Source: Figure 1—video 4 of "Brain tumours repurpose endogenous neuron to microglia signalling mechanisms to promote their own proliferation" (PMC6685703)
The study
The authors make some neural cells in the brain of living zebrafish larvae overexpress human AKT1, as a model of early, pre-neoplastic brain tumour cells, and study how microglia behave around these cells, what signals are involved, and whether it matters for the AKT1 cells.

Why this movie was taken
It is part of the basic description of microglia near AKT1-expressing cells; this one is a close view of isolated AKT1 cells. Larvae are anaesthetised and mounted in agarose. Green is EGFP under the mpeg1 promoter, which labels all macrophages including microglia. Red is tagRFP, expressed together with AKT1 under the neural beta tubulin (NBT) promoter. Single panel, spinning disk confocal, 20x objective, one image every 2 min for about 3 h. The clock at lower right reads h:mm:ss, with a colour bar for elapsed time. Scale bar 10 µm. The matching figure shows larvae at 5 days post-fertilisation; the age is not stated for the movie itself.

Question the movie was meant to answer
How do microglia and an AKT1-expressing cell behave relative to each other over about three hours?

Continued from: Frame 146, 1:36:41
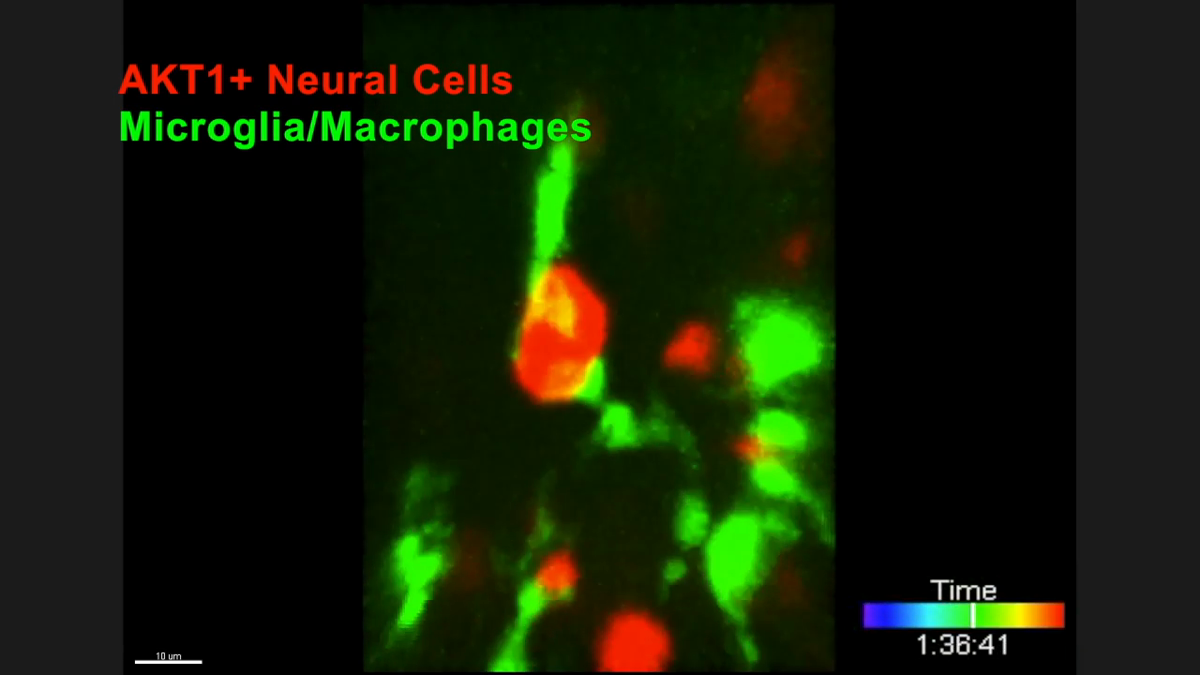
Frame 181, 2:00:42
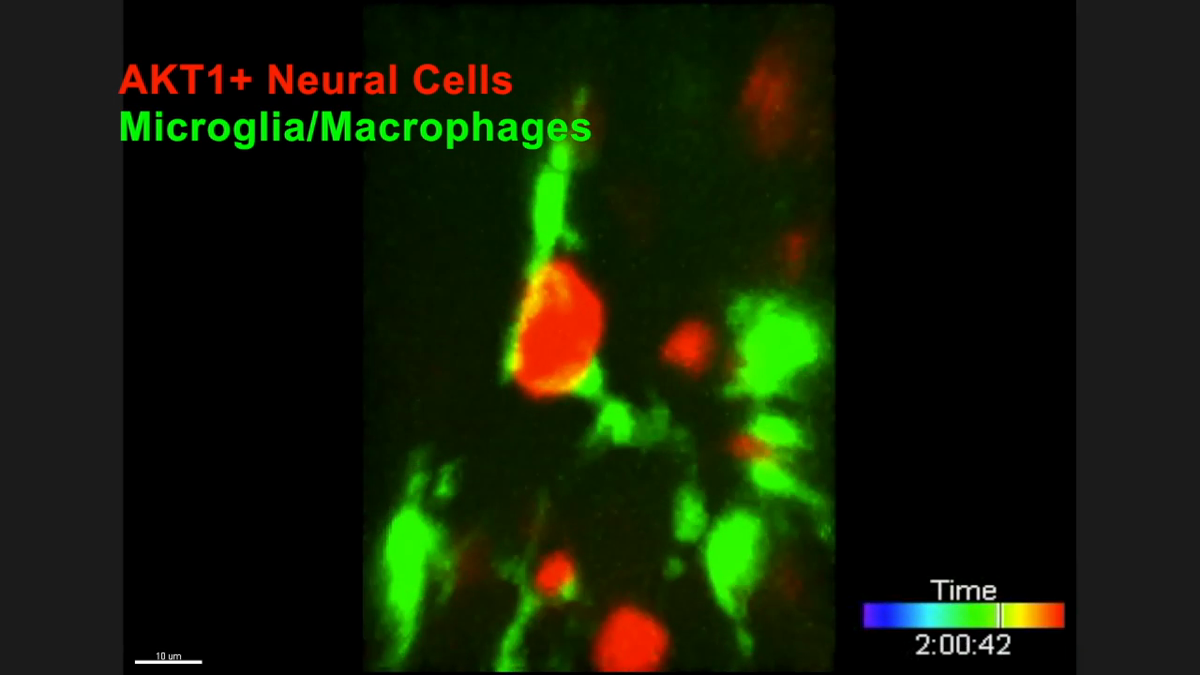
The elongated microglial cell is probably shifting its coverage from the AKT1 cell's face to its flank, rather than letting go. Its broad EGFP patch thins to a curved strip by 1:44:42, briefly ends in a bright spot at 1:50:42, then largely clears by 2:00:42. Meanwhile a small EGFP knob on the flank enlarges from 1:40:42 and joins the main process as a continuous edge strip, and a short side branch grows from the process just before it reaches the AKT1 cell. Loss and gain at once argue against simple dimming and fit actin-driven redistribution, though movement in depth could contribute. The wedge persists with a thinner overlap. Two hours of contact have not produced visible engulfment; the uncovered AKT1 cell now looks like one body, so the earlier seam was probably a coverage boundary.

The third microglial cell's thread persists as a short stub, dims around 1:50:42 and lengthens again by 1:54:42, but stays about 10 µm short, so no second inspection is seen. The same cell's EGFP overlaps the small tagRFP-positive body most around 1:40:42, then intermittently. A distant microglial cell consolidates into a thick body by 1:48:42, then sends out fresh branches, remodelling without approaching.

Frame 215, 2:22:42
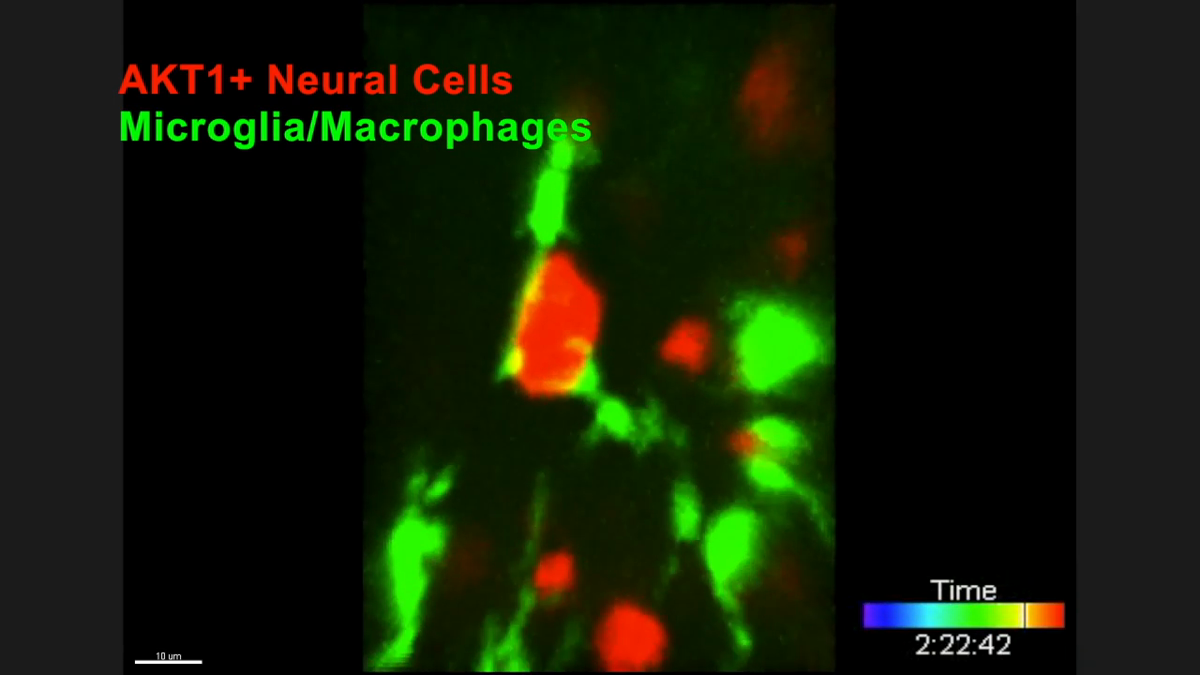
The two microglia now hold the AKT1 cell mainly by its flank and opposite corner, and each keeps reshaping its own contact. The elongated cell's last overlap on the upper face fades by about 2:10:42, while its flank strip persists and the knob at the strip's far end brightens. Its thick shaft now joins the strip through a narrow neck with a short side branch beside it, so it has slimmed the connection without letting go. This supports the earlier shift to the flank.

At the wedge, a small EGFP hook grows on the AKT1 cell's face from about 2:14:42 and is strongest around 2:20:42. The second microglial cell is probably extending a process there, though movement in depth could contribute. Withdrawal by one cell and local advance by the other argue against a coordinated wrap, and the AKT1 cell remains intact.

The third cell's thread stays about 10 µm short. EGFP at the small tagRFP-positive body's edge is lost by 2:04:42 apart from a faint return at 2:16:42, so that possible contact did not last. The distant microglial cell extends side branches around 2:06:42, then pushes one branch about 5 µm toward the AKT1 cell by 2:20:42, still roughly 9 µm from the flank, and draws it back by 2:22:42. This brief reach is consistent with continuing surveillance.

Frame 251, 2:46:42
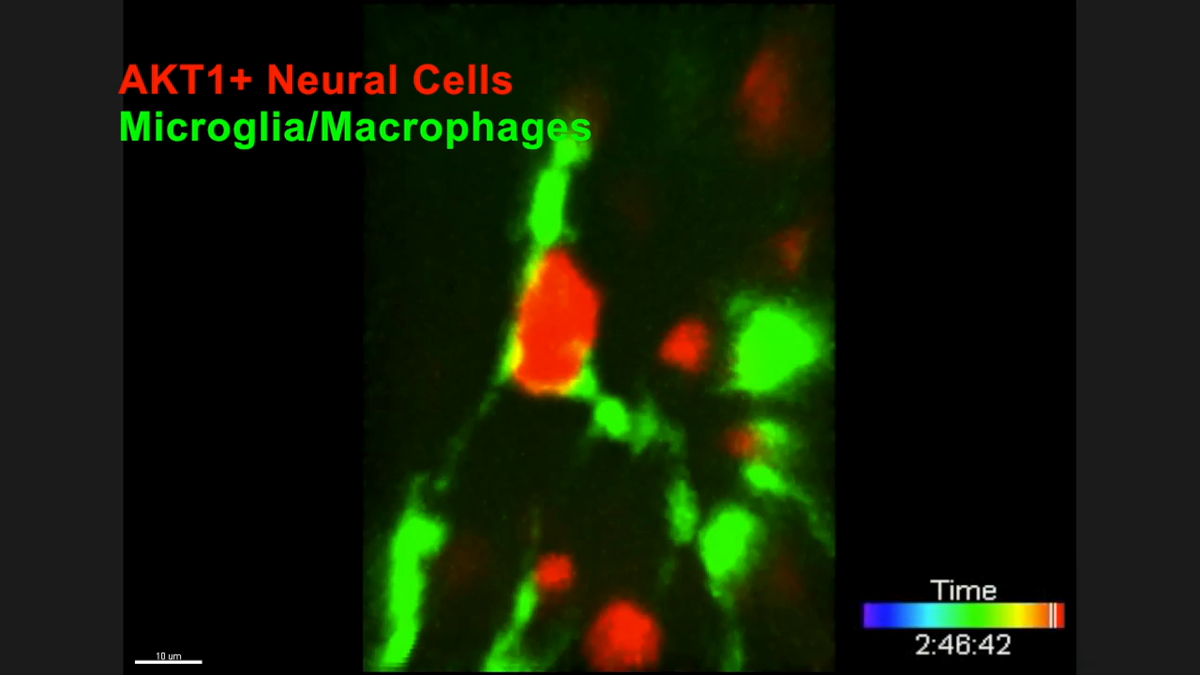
The distant microglial cell now appears to reach the AKT1 cell with a long, thin process. A faint extension by 2:30:42 is largely lost by 2:38:42. A thread then spans most of the gap at 2:42:42, and by 2:44:42 a continuous line of roughly 20 µm meets the tail of EGFP at the far end of the flank strip, where it remains at 2:46:42. As it appears, the distant cell's forked tips shrink, consistent with actin-driven redistribution into one branch. The repeated short attempts look like searching, but focus could contribute, and the flank strip may have grown to meet it. The thread joins where EGFP already sits, so contact with the other microglial cell is as likely as contact with the AKT1 cell.

Both original holds persist. The hook at the wedge thins and dims by about 2:28:42 but does not disappear, so the second microglial cell has drawn back only part of that advance. A thin EGFP strip along the AKT1 cell's lower edge, running from the wedge toward the flank, brightens briefly around 2:42:42. The third cell's thread has nearly faded, while the AKT1 cell remains intact.

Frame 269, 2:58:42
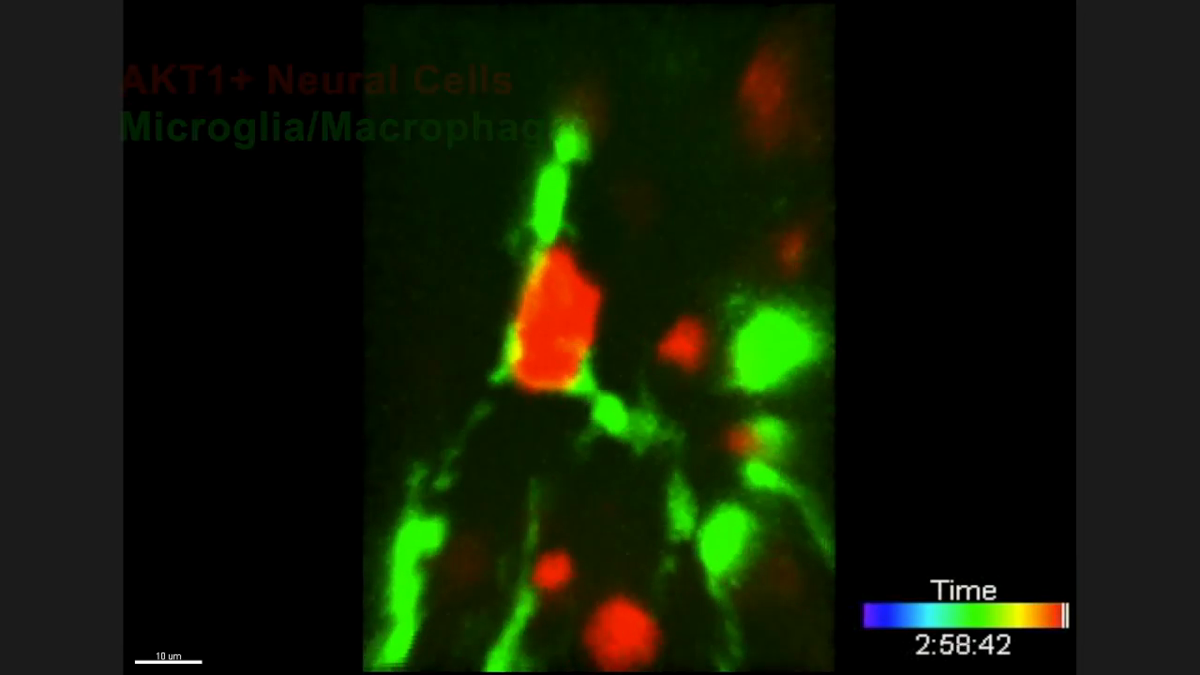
The distant microglial cell's link to the AKT1 cell's flank is brief, while the two original microglia keep their holds to the end. The thread is beaded by 2:48:42, separates from the flank by about 2:52:42, and at 2:58:42 a gap of roughly 4 µm lies between it and a short EGFP spur on the flank. Only the outer end is lost: most of the process remains and its base thickens again with forked tips. That could be a small withdrawal, or a thin segment leaving focus. The recording ends too soon afterwards to tell whether this cell would return.

The elongated cell enlarges a small side branch near its narrow neck, so it is still remodelling beside a stable attachment. The third cell's thread becomes clear again but ends more than 10 µm short.

Over nearly three hours, two microglia stay attached while their coverage shifts, and others make only brief approaches. The AKT1 cell remains intact but has lengthened from about 19.5 by 13 to 22 by 12.5 µm, with a pointed end at the elongated cell's neck. This movie favours lasting, dynamic association over engulfment. It does not show what holds the cells together or whether contact helps the AKT1 cell.

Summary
Microglia normally survey the larval brain with processes that turn over within minutes. In this movie, two microglia instead stay attached to one AKT1 cell from 0:00:00 to 2:58:42, one by a thick process and one by a wedge on the opposite side. Both contacts exist before recording starts.

The attachments last, but the coverage shifts. EGFP overlap grows from about a third of the AKT1 cell at 1:00:41 to about 55% by 1:22:41, first fusing with the wedge, then parting from it by 1:28:41 and staying joined to the elongated cell. It narrows by 1:36:41 and has largely moved to the flank by 2:00:42. This probably reflects actin-driven spreading and withdrawal, although movement in depth could contribute. A small hook at the wedge grows from 2:14:42, peaks around 2:20:42 and then partly recedes.

Other microglia keep remodelling and make only brief approaches: a third cell's process reaches the AKT1 cell from about 1:26:41 to 1:30:41, and a distant cell's thread meets the flank EGFP from 2:44:42 until about 2:50:42. The AKT1 cell is not visibly engulfed or fragmented.

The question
The two microglia keep a lasting, changing contact with the AKT1 cell, which stays intact, while other microglia touch or approach it only for minutes. The AKT1 cell and its attached microglia shift together; most of this is tissue drift, although the AKT1 cell also moves about 4 µm relative to the nearest tagRFP-positive body. The movie answers the descriptive question clearly for this one cell. Frames at 0:00:00, 0:12:41, 1:22:41, 2:00:42 and 2:58:42 show the persistence and the shifting coverage; those at 1:28:41 and 2:46:42 show the brief approaches.

It answers only partly whether this behaviour is typical or caused by AKT1, because it contains no control neural cell and the start of contact was missed. The authors' earlier work reports only occasional, short contacts with control cells and long contacts without phagocytosis of AKT1 cells (PMC5821457). In this study's control movie, however, EGFP overlaps at least one control cell for most of three hours, so one persistent overlap is not by itself specific to AKT1. This movie does not show the signals involved or any effect on AKT1 cell survival or growth.

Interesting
1. The AKT1 cell changes from a rounded oval of about 19.5 by 13 µm to a more angular, tapered shape of about 22 by 12.5 µm, with its narrow end and corners near microglial contacts. Microglia might pull on it, or it might reshape itself or rotate. Confidence is moderate for the shape change and low for the cause. Laser-cutting a process and looking for recoil, with a membrane marker, would test tension.

2. Attached microglia stay while later visitors lose contact within minutes. Existing contacts might limit newcomers, or visitors might simply be surveying. Confidence is low, with one target and few visits, the last cut short by the end of recording. Ablating one attached microglial cell should lengthen later visits if occupancy matters.

3. Coverage spreads and withdraws without loss of attachment, and the main patch changes which microglial cell it is joined to around 1:24:41. This suggests separate control of anchoring and spreading, or two microglia exchanging the same surface. Confidence is moderate for the redistribution and low for the mechanism. Faster three-dimensional imaging with an F-actin reporter and differently labelled microglia, plus an inhibitor of branched actin assembly, would test this and check movement in depth.

